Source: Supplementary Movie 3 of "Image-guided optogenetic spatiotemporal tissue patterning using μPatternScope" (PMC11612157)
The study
The authors build a micromirror projector that sends light patterns onto cells under a microscope, and engineer mammalian cells with a blue-light-responsive gene switch (LOVpep/ePDZb) designed to drive expression of a constitutively active human caspase-3 (revCASP3). They use the two together in 2D cultures.

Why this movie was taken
To look qualitatively at the timing of the cells' response to different light doses in one field. A 2D culture of the engineered CHO-K1 ApOpto line (Chinese hamster ovary cells, one selected clone) was lit continuously with a blue-light intensity gradient (maximum about 175 µW/cm²); the direction of the gradient is not marked in the frames. This single-panel movie shows only the SYTOX Blue channel (blue), a nucleic acid stain used to mark nuclei of dead cells; brightfield and GFP of the same experiment are in separate movies. Wide-field imaging, 4X objective with 1.5X extra magnification, one image every 30 min for 24 h; printed clock in hours:minutes. No scale bar is drawn.

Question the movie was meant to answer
How does the SYTOX Blue signal behave over time and across the field under graded blue light?

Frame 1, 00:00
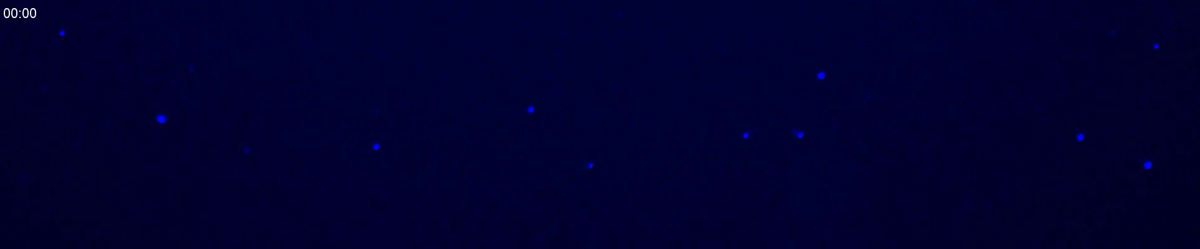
The culture is a sheet of CHO-K1 ApOpto cells carrying a light-operated death switch. In LOVpep systems, blue light loosens a helix on the LOV domain and uncovers a peptide that ePDZb binds; here that pairing is designed to turn on transcription of revCASP3. This caspase-3 is active without cleavage by an initiator caspase, so once enough is made it should cut its substrates and drive apoptosis directly. SYTOX Blue cannot cross an intact plasma membrane, so it reports a late step, when a dying cell becomes leaky and the dye reaches its nucleic acids. In culture without phagocytes, apoptotic cells commonly reach that stage by secondary necrosis. The signal should therefore lag behind light by the time needed for transcription, translation, proteolysis and membrane failure, and the gradient tests whether dose changes that delay or the number of cells dying.

At the start, nearly all cells are excluding the dye. Only about ten compact nuclei are clearly stained, scattered along the whole field with no obvious bias toward either end; the one enlarged is a single, isolated body. Light-induced caspase could hardly have acted yet, so these are probably background deaths from routine turnover or handling. Living cells are present but invisible in this channel.

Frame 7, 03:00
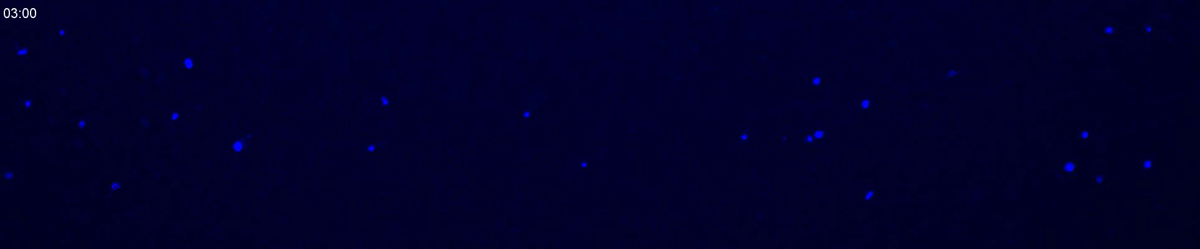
The culture is losing cells slowly, and most of the sheet still excludes SYTOX Blue. Clearly stained nuclei have risen from about ten to roughly two dozen. Some new ones were already present by 00:30, which is probably too soon for light to have driven revCASP3 transcription, translation and killing. At least those cells were likely already failing, or stressed by handling or the start of illumination; later ones could include the first light-induced deaths, but this channel cannot separate them.

Several nuclei brighten over one to two hours, including one beside an already dead neighbour and one that was barely visible at 00:00. Their membranes probably become leaky gradually, letting dye build up on the nucleic acids. Another stained body swells and peaks at 01:00, then shrinks, perhaps as the corpse condenses or turns.

New deaths are more numerous toward one end (about two to nine), but they also appear near the other end and in between, so a dose-dependent pattern is not yet established.

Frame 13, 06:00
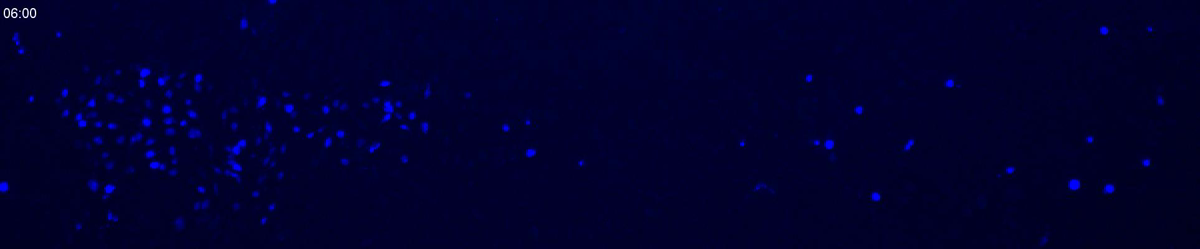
Death has changed from scattered background loss to a synchronised, localised wave, as expected if revCASP3 has reached a lethal level where light is strongest. Faint nuclei appear from about 03:30 in one end-third of the field. By 06:00 roughly 120 are stained there, concentrated in a band along the middle of the strip and thinning toward mid-field, while the opposite half gains only a few. That end probably receives the most light. The very margin stays sparse, perhaps because it lies outside the projected pattern.

After about 04:30 the stained zone fills in more than it lengthens. Neighbours probably cross the caspase threshold at different times because their expression varies. Individual nuclei brighten in place over one to two hours, so dye enters gradually.

Matching brightfield and GFP movies of this field show these cells rounding up as they stain, yet still full of GFP. They are therefore leaking a small dye before they lose cytoplasmic protein, an early stage rather than finished secondary necrosis. The 3.5 h delay fits gene expression, then proteolysis and the first membrane damage. Phototoxicity cannot be excluded without a switch-free control.

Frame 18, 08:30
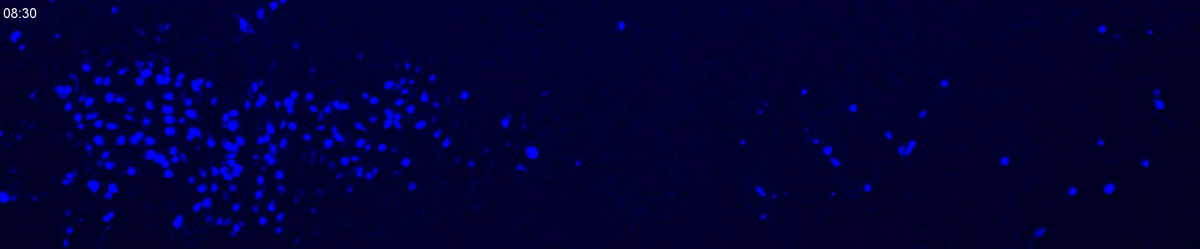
Cells in the high-light end are still dying at nearly full pace. Stained nuclei in this two-fifths of the field rise from about 120 to about 225, a steady 40 or so per hour with no slowing by 08:30, and the total dye signal climbs faster in the last hour than before. Part of that climb is dye entering nuclei that were faint at 06:00 and are bright by 07:30. New faint nuclei keep appearing between the bright ones, consistent with neighbours reaching lethal revCASP3 levels at different times. Death also widens from the middle of the strip toward its long edges, perhaps because the light weakens there.

The dense zone lengthens from roughly a quarter to a third of the field, with a few scattered deaths beyond it. Dimmer light may make caspase accumulate more slowly, so that these cells die later. In the matching GFP movie the sheet is continuous beyond this edge, so the cells there are alive rather than absent. The far half rises from about 20 to 30 stained bodies, mostly isolated.

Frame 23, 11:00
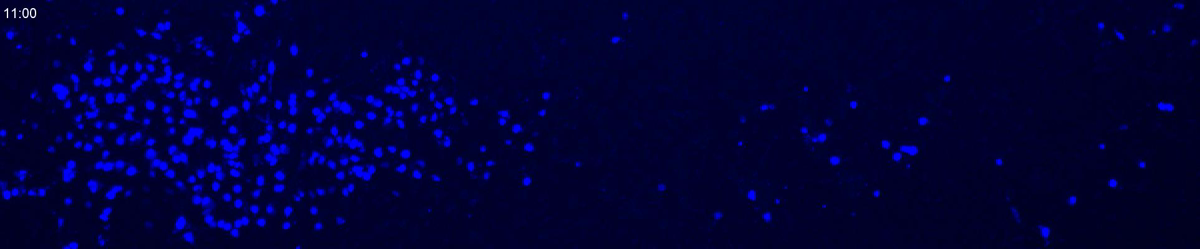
Killing in the high-light end continues but begins to slow: stained nuclei rise from about 225 to about 310, near 33 per hour against 40 before. Most appear along the zone's flanks and borders, because its core is nearly used up; in the matching GFP movie almost no unstained, GFP-bearing cells remain there by 11:00. Many late nuclei start faint and brighten over one to two hours. These cells probably made revCASP3 more slowly or tolerated more of it.

Core corpses now enter a second stage. In the matching movies, cells stained hours earlier swell into pale balloons and abruptly lose their GFP from about 09:00 onward, which fits final membrane rupture, or secondary necrosis.

The sparse margin at this end also gains nuclei. Weak stray light could explain that, but so could drifting corpses or bystander stress.

Down the gradient, stained cells become denser near the leading edge, but the edge itself barely moves and mid-field stays almost empty. That is compatible with a dose threshold, though slow caspase accumulation remains possible. The far half gains about 15 scattered bodies.

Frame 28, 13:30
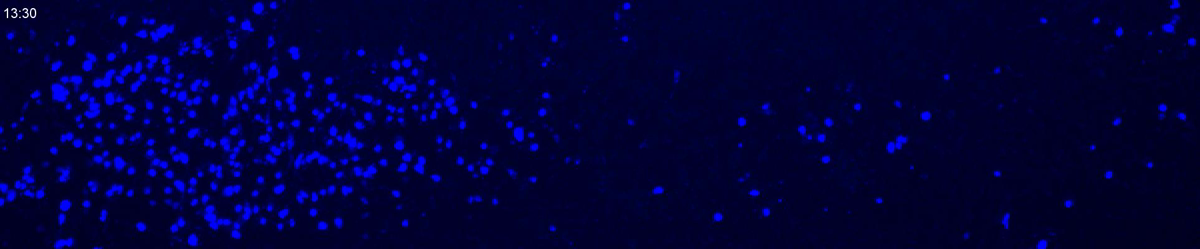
New death in the high-light end has slowed to about half its previous rate: stained bodies rise from about 310 to 350, while total dye signal there nearly levels off. A few nuclei in the dense zone still start faint and brighten in place, so some cells are only now losing membrane integrity. Meanwhile many large stained bodies and clumps shrink. In the matching movies, stained cells balloon and lose GFP at about the time their dye-filled area contracts, so the shrinkage probably marks rupture of long-dead cells, perhaps with DNA loss. Counts therefore show bodies present at each time, not cumulative deaths.

Toward mid-field, stained bodies just beyond the dense zone double from about 15 to 30, without a second wave. Brightfield and GFP show a continuous living sheet there, so the low number is not a lack of cells. These cells are probably near the lethal revCASP3 level, with the most sensitive dying first.

The far half rises from about 48 to 60 bodies: some corpses shrink, but scattered new ones outnumber losses. Background loss or weak light could cause this.

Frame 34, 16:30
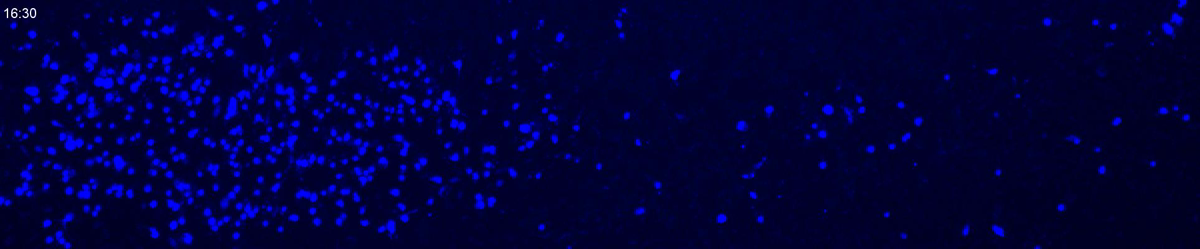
The high-light end is close to balance: a few cells still become leaky while older corpses move, break up or fade, so stained bodies rise only from about 350 to 380 and their total stained area hardly changes. Near the sparse margin, faint nuclei, some elongated, appear between corpses and brighten slowly. In the matching GFP movie, spread unstained cells remain at this margin and along the zone's flanks, so some cells survive here despite the light, while the core has almost none. One large corpse clump loosens between 13:30 and 15:00 while other bodies gather into new groups. Corpses are therefore probably only loosely attached, carried by medium or pushed by surviving cells, so changes in local density are not all deaths.

At the leading edge, about ten more bodies join the border toward mid-field and the dense zone creeps slightly farther, but no new front forms. One faint mid-field nucleus brightens over about two hours, again consistent with gradual leakage. Such a slow advance suggests that dimmer light delays killing, although a fraction of cells may never reach a lethal revCASP3 level. The far half gains about a dozen stained bodies.

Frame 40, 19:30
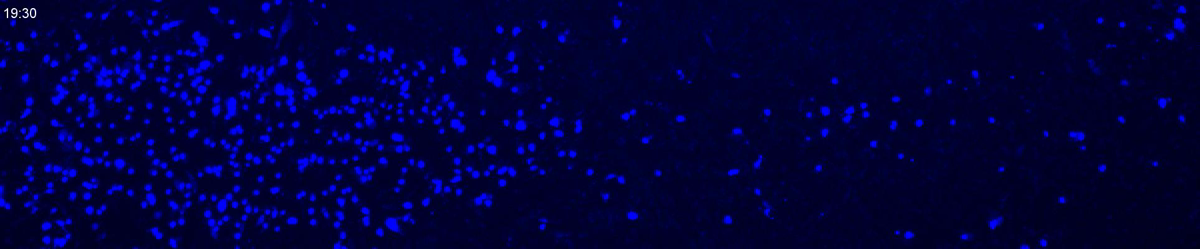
The core of the high-light end is now dominated by the ageing of its corpses, while late deaths continue mostly at its flanks, margin and border; stained bodies there rise from about 380 to 420, part of which may be clumps separating. Several large stained bodies shrink. One in a cluster near the sparse margin turns diffuse from about 18:00 and has almost vanished by 19:30, while the small bodies beside it stay bright. It already had little GFP, and brightfield shows a pale, swollen remnant, so its chromatin is probably dissolving after the cell lysed, although a corpse lifting out of focus could look similar. Other groups loosen or rotate, again consistent with weakly attached remains. Loss of signal here therefore does not mean recovery.

At the leading edge, a few more nuclei become stained and the border fills in, with only a slight extension toward mid-field. Cells there may be just reaching a lethal revCASP3 level, but drifting corpses could contribute. The far half rises by about a third, from some 73 to 95 bodies, still scattered. Either background death is accumulating or weak light kills a small fraction slowly. No second wave has started.

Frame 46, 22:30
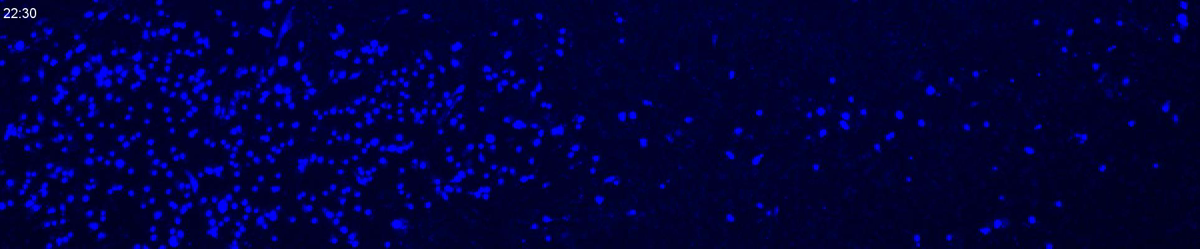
Corpses in the high-light end are rupturing and breaking down, with a trickle of new leakage around them. Near the outer margin, a large bright pair of stained bodies swells at 21:30 and breaks into smaller, dimmer pieces by 22:30. Another elongated body enlarges until 21:00, then shrinks to a single round remnant by 21:30. In the matching GFP movie both lose their GFP at these moments, and brightfield shows the second balloon, so these are probably delayed membrane ruptures rather than slow fragmentation. Next to them, small bodies gather into a tight group as a faint, widely spread GFP-bearing cell moves in, so surviving cells probably push corpses about.

Several elongated nuclei there are faint at 20:30 and strengthen steadily over two hours. Each lies in a spindle-shaped cell that keeps its GFP while contracting, so these are late-dying, still attached cells admitting dye gradually.

At the leading edge, about twenty more bodies accumulate between the dense zone and mid-field, so the border keeps creeping. The far half gains about ten. At 22.5 h of light, lower dose appears both to delay death and to reduce the number of cells dying.

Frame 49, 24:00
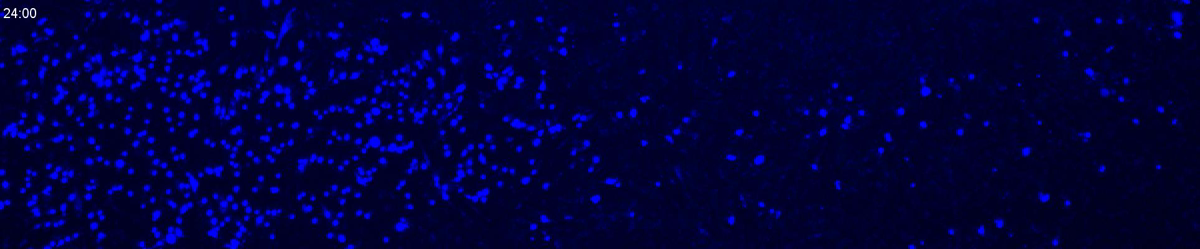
By 24 h the core of the high-light zone is a bed of ageing corpses, with a few late cells still becoming leaky around it. Near the outer margin, one large stained body swells at 23:00, just as its cell loses GFP in the matching movie, and is small again by 23:30, which fits final rupture. Nearby, a faint nucleus appears in a still-spread cell and strengthens by 24:00, consistent with gradual dye entry, while a loose corpse group keeps rearranging.

The border gains little in this last interval and no second wave appears. Dense staining reaches almost to mid-field, then falls off steeply; the far half holds roughly 115 scattered bodies. The dim texture, darker where death is dense, follows the GFP of unstained cells, so it comes largely from the living sheet. Such cells still lie beyond the border, and a minority persist at the margin and flanks of the killing zone.

Overall, death begins after about 3.5 h, rises steeply until about 9 h, then tails off while the zone slowly lengthens. Lower dose probably both slows killing and spares more cells. In HeLa cells given direct caspase-3, intermediate activity likewise left most alive [PMC9942801]. Light toxicity remains untested here.

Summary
In these CHO-K1 ApOpto cells, blue light is designed to pair LOVpep with ePDZb and switch on revCASP3, a caspase-3 that needs no upstream activation. SYTOX Blue marks cells whose membrane admits dye. At 00:00 only about ten nuclei were stained, and scattered deaths by 03:00 were probably mostly background. From about 03:30 cells at one end began to leak. In that two-fifths of the field, stained bodies reached about 120 at 06:00, 225 at 08:30, 310 at 11:00 and 350 at 13:30: steady recruitment of some 40 per hour to about 09:00, then slowing. Individual nuclei brightened over one to two hours. Later, deaths continued mostly at the zone's flanks, margin and border, while corpses in its core moved, shrank and faded. The dense zone crept from about 37% of the field length at 13:30 to nearly half by 24:00. The far half rose from about ten stained bodies to 115 but stayed sparse. Matching brightfield and GFP movies show cells rounding up as they stain, keeping GFP for hours, then ballooning and losing it.

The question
Largely yes, qualitatively. The SYTOX Blue signal starts low, rises after about 3.5 h, climbs steeply to 9–11 h, then slows. It is strongly uneven: 06:00 shows localised onset, 13:30 a dense zone, and 19:30 and 24:00 its slow extension with far fewer stained bodies beyond. The sheet is nearly confluent along the whole field at the start, so uneven cell density does not explain this. It fits more light causing earlier and more frequent death. The creeping border suggests dose affects timing as well as the fraction dying, so a pure threshold is too simple. The movie cannot give a dose–response curve, because gradient direction and local intensity are not shown, and stained bodies split, fade or move. Nor can it separate caspase killing from phototoxicity. Other CHO cells in suspension kept viability near 90% under intermittent blue light averaging up to about 4 W/m², though growth slowed [PMC11621146]; the maximum here is 1.75 W/m². That makes light damage alone less likely, but a switch-free control is needed.

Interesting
First, dense death falls off steeply near mid-field, yet this border creeps for hours through a living sheet. Cells may need a critical revCASP3 level, reached slowly in dimmer light; corpse drift could contribute. I am moderately confident. Map the light, track cells with a caspase-3 reporter, and extend imaging.

Second, close neighbours become leaky hours apart, though their light dose is probably similar, and some spread cells outlast 24 h at the margin and flanks. Differences in switch expression, cell state or caspase inhibitors could explain this. Even sister HeLa cells with direct caspase-3 activation can differ in fate, and caspase level alone does not predict it [PMC9942801]. The asynchrony is clear, its cause unknown. Track single cells with a revCASP3-linked reporter and a cell-cycle marker.

Third, membrane failure appears to have two stages. Most tracked cells admit dye at about the time they round up, but lose GFP typically 4–9 h later, when the stained body swells and then shrinks. Small leaks may come first and rupture later. In L929 cells, gasdermin E, cut by caspase-3, speeds SYTOX Blue entry, and larger molecules tend to escape last [PMC8720079]. The sequence is well supported, the pore is a guess. Remove gasdermin E or block membrane rupture, and follow dye and GFP in the same cells. Some remnants later blur away, including one between 18:00 and 19:30, perhaps through DNA loss; a histone tag and focal stacks would test that.

